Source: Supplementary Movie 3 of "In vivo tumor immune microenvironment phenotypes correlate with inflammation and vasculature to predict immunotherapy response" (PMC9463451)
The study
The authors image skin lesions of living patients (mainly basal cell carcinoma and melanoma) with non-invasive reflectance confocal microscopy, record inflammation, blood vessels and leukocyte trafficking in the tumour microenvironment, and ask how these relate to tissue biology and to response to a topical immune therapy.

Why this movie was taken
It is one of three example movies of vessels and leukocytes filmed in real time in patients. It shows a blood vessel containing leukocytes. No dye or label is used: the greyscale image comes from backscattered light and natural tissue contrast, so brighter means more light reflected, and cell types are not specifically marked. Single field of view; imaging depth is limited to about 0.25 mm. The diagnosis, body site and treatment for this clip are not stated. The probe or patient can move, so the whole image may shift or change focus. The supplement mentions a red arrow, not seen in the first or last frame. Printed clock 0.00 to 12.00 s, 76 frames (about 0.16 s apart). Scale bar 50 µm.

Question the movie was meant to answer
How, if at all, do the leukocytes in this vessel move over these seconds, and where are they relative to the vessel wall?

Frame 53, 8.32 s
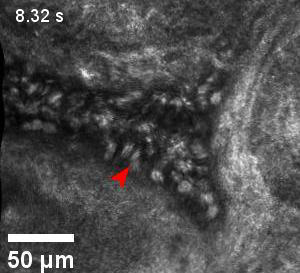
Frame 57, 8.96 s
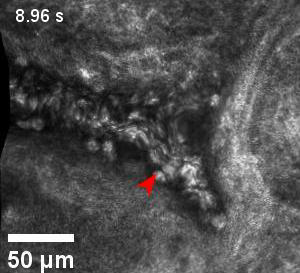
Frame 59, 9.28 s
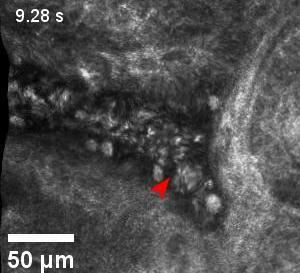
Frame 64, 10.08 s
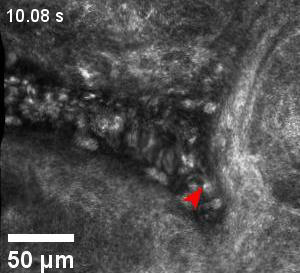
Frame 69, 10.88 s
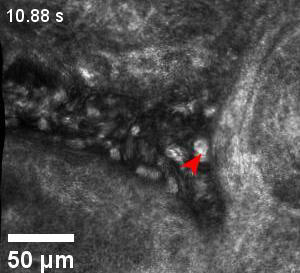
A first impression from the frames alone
A lower-wall leukocyte, later a doublet, may have held about as long as the cell beside the collagen band. Seen: a bright body occupies nearly the same wall position from about 8.32 s to 10.24 s. A second body joins it near 9.60 s. The drawn-out pair slips about 5 µm near 10.88 s and then holds again, dimming, to 12.00 s. If this is one cell throughout, its net shift is only about 8 µm in 3.7 s (about 2 µm/s), while interior cells are replaced every sample. Inference: the summary credits the longest hold to the collagen-band cell and links it to low shear at a stagnation point. A similar hold on a wall with through-flow would point to adhesion strength or a sticky endothelial patch. It would also make the doublet a candidate for cell-on-cell capture. Identity through the crowded frames near 8.96–9.28 s is uncertain.

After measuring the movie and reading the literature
White blood cell lodges on vessel wall; neighbour joins
In a small blood vessel in one patient's skin, one bright cell, probably a white blood cell, stays near the same spot on the wall for at least 3.7 seconds, a second body appears touching it on the upstream side, and the two slip about 4 to 5 micrometres once and hold again; this looks like ordinary stop-and-go adhesion, and why it holds was not tested.

What is missing comes first. Wall shear, cell type and adhesion molecules cannot be measured in this film, and there is no independent movie: Movies 2 and 3 are both crops of Movie 1. The two counts that the stronger readings need came out against them or neutral. Arrivals close upstream of held cells were 4 of 27, no more than chance (p = 0.41), and wall cells did not slip together more than chance (p = 0.37).

What is seen is one cell and one pair. White blood cells leave the blood by slowing, rolling and stopping on the vessel wall. The first reader saw a bright body hold on the lower wall, become a pair, slip and hold again, but doubted its identity in crowded frames. The parent movie has no arrow over it and shows a single body there at 8.8-9.3 s. Tracking follows it about 9 µm in 3.7 s, while interior patches beside it turn over. Three weak steps fall within the interior range, so a handover of cells is unlikely but not excluded. The second body appears at 9.60 s on the upstream side. A lasting dip separates two peaks, yet area grows only 1.4-fold, so one stretching cell remains possible. Both lobes slip 4-5 µm at 10.72-10.88 s while tissue moves at most 0.15 pixel, then hold to the end while dimming.

What must be narrowed: the hold is the longest of 41 lower-wall tracks (4.0 s; next 3.0 s), the top of a range. It is shorter as filmed than the collagen-band body's 5.9 s, so equal holding is not shown. The spot was occupied in 45 of 76 frames, but wall segments do not differ clearly in speed, so neither a sticky patch nor a slow-flow pocket is shown. I withdraw the idea of a shared flow surge: only 2 of 5 automatic wall tracks step at that moment. No heartbeat rhythm was found.

The captions already report temporarily adherent, rolling and inching cells. All seven main figures were viewed and none plots this cell; the Fig. S1b image could not be opened. The nearest opened paper, PMC10587353, reports stop-and-go, near-stationary and clustered leukocytes without dye in inflamed human mouth lining. What remains new is a timed record of one pair.

Verdict: the observation holds for one cell and one pair; cause is untested; the behaviour is a new case of a known kind. A longer film with wall flow speed would separate adhesion from slow flow.

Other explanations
1. Low shear or vessel geometry, not adhesion: about 40% as a contributing cause. For: many slow bodies on this stretch. Against a local hotspot of either kind: segment medians -3.8, -6.1, -2.5, -4.3 µm/s with 6-12 tracks each. Needs wall shear; not measurable here.
2. Different cells handed over at one position: about 10%. For: correlation 0.68 and 0.72 at two steps; site re-used. Against: arrow-free frames show one body.
3. Cell-on-cell capture: about 7%. For: contact on the upstream side. Against: 4 of 27 arrivals lie within 17 px (about 13 µm) upstream of a held track, including this one; permuting positions gives 3.24 expected, p = 0.41. None of 27 lies downstream (expected 1.84); that asymmetry was not tested on its own. Close gaps overall are fewer than shuffled (0.248 vs 0.294 ± 0.020), against clustering, though that null is imperfect. Blockage or independent arrest fits equally.
4. One cell elongating into two lobes: about 15%. For: area only 1.4-fold. Against: lobe appears in one frame with a lasting dip.
5. Image shift making the slip: below 5%. A small axial change may explain the dimming; emigration untestable in one plane.
6. Shared flow surge or heartbeat moving several bound cells: below 5%. 14 co-step pairs against 12.6 ± 3.4 expected, p = 0.37; no heartbeat rhythm.

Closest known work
Nearest opened: PMC10587353, label-free imaging of human oral mucosa. In inflamed tissue, near-stationary leukocytes (0.7 ± 0.7 µm/s) formed clusters and slow rollers (11 ± 6 µm/s) moved stop-and-go. Same: brief holds, stop-and-go, touching cells, living person, no dye. Differs: mouth, other optics. Left as new: only the timed record of one pair forming and slipping in a skin-lesion vessel.
PMC9463451 (source, opened): same recording and same class of behaviour; no dwell times, pair or slip found.
PMC3610295, PMC3414823, PMC5820395: seen in search only, not opened. That leukocytes can capture one another is established knowledge here, not checked in an opened paper.

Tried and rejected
Shared slips: 45 steps in 268 transitions of 41 tracks; 14 co-step pairs, null 12.6 ± 3.4, p = 0.37; at 68→69 only 2 of 5 tracks step. This withdraws the shared-surge reading in my first draft. Arrivals beside held cells: 4 of 27 upstream, p = 0.41. Close gaps: fewer than the null. Heartbeat: a 1.08 Hz peak in whole-vessel decorrelation (22% of power) fell to 2.6-5.7% in wall and interior regions; wall and interior uncorrelated (r = 0.05, p = 0.375). Wall hotspot: no clear difference. Stroma drift: none at the slip. The tests of checks use automatic tracks in one vessel, have low power, and were not calibrated on a known positive case, so they do not prove absence.

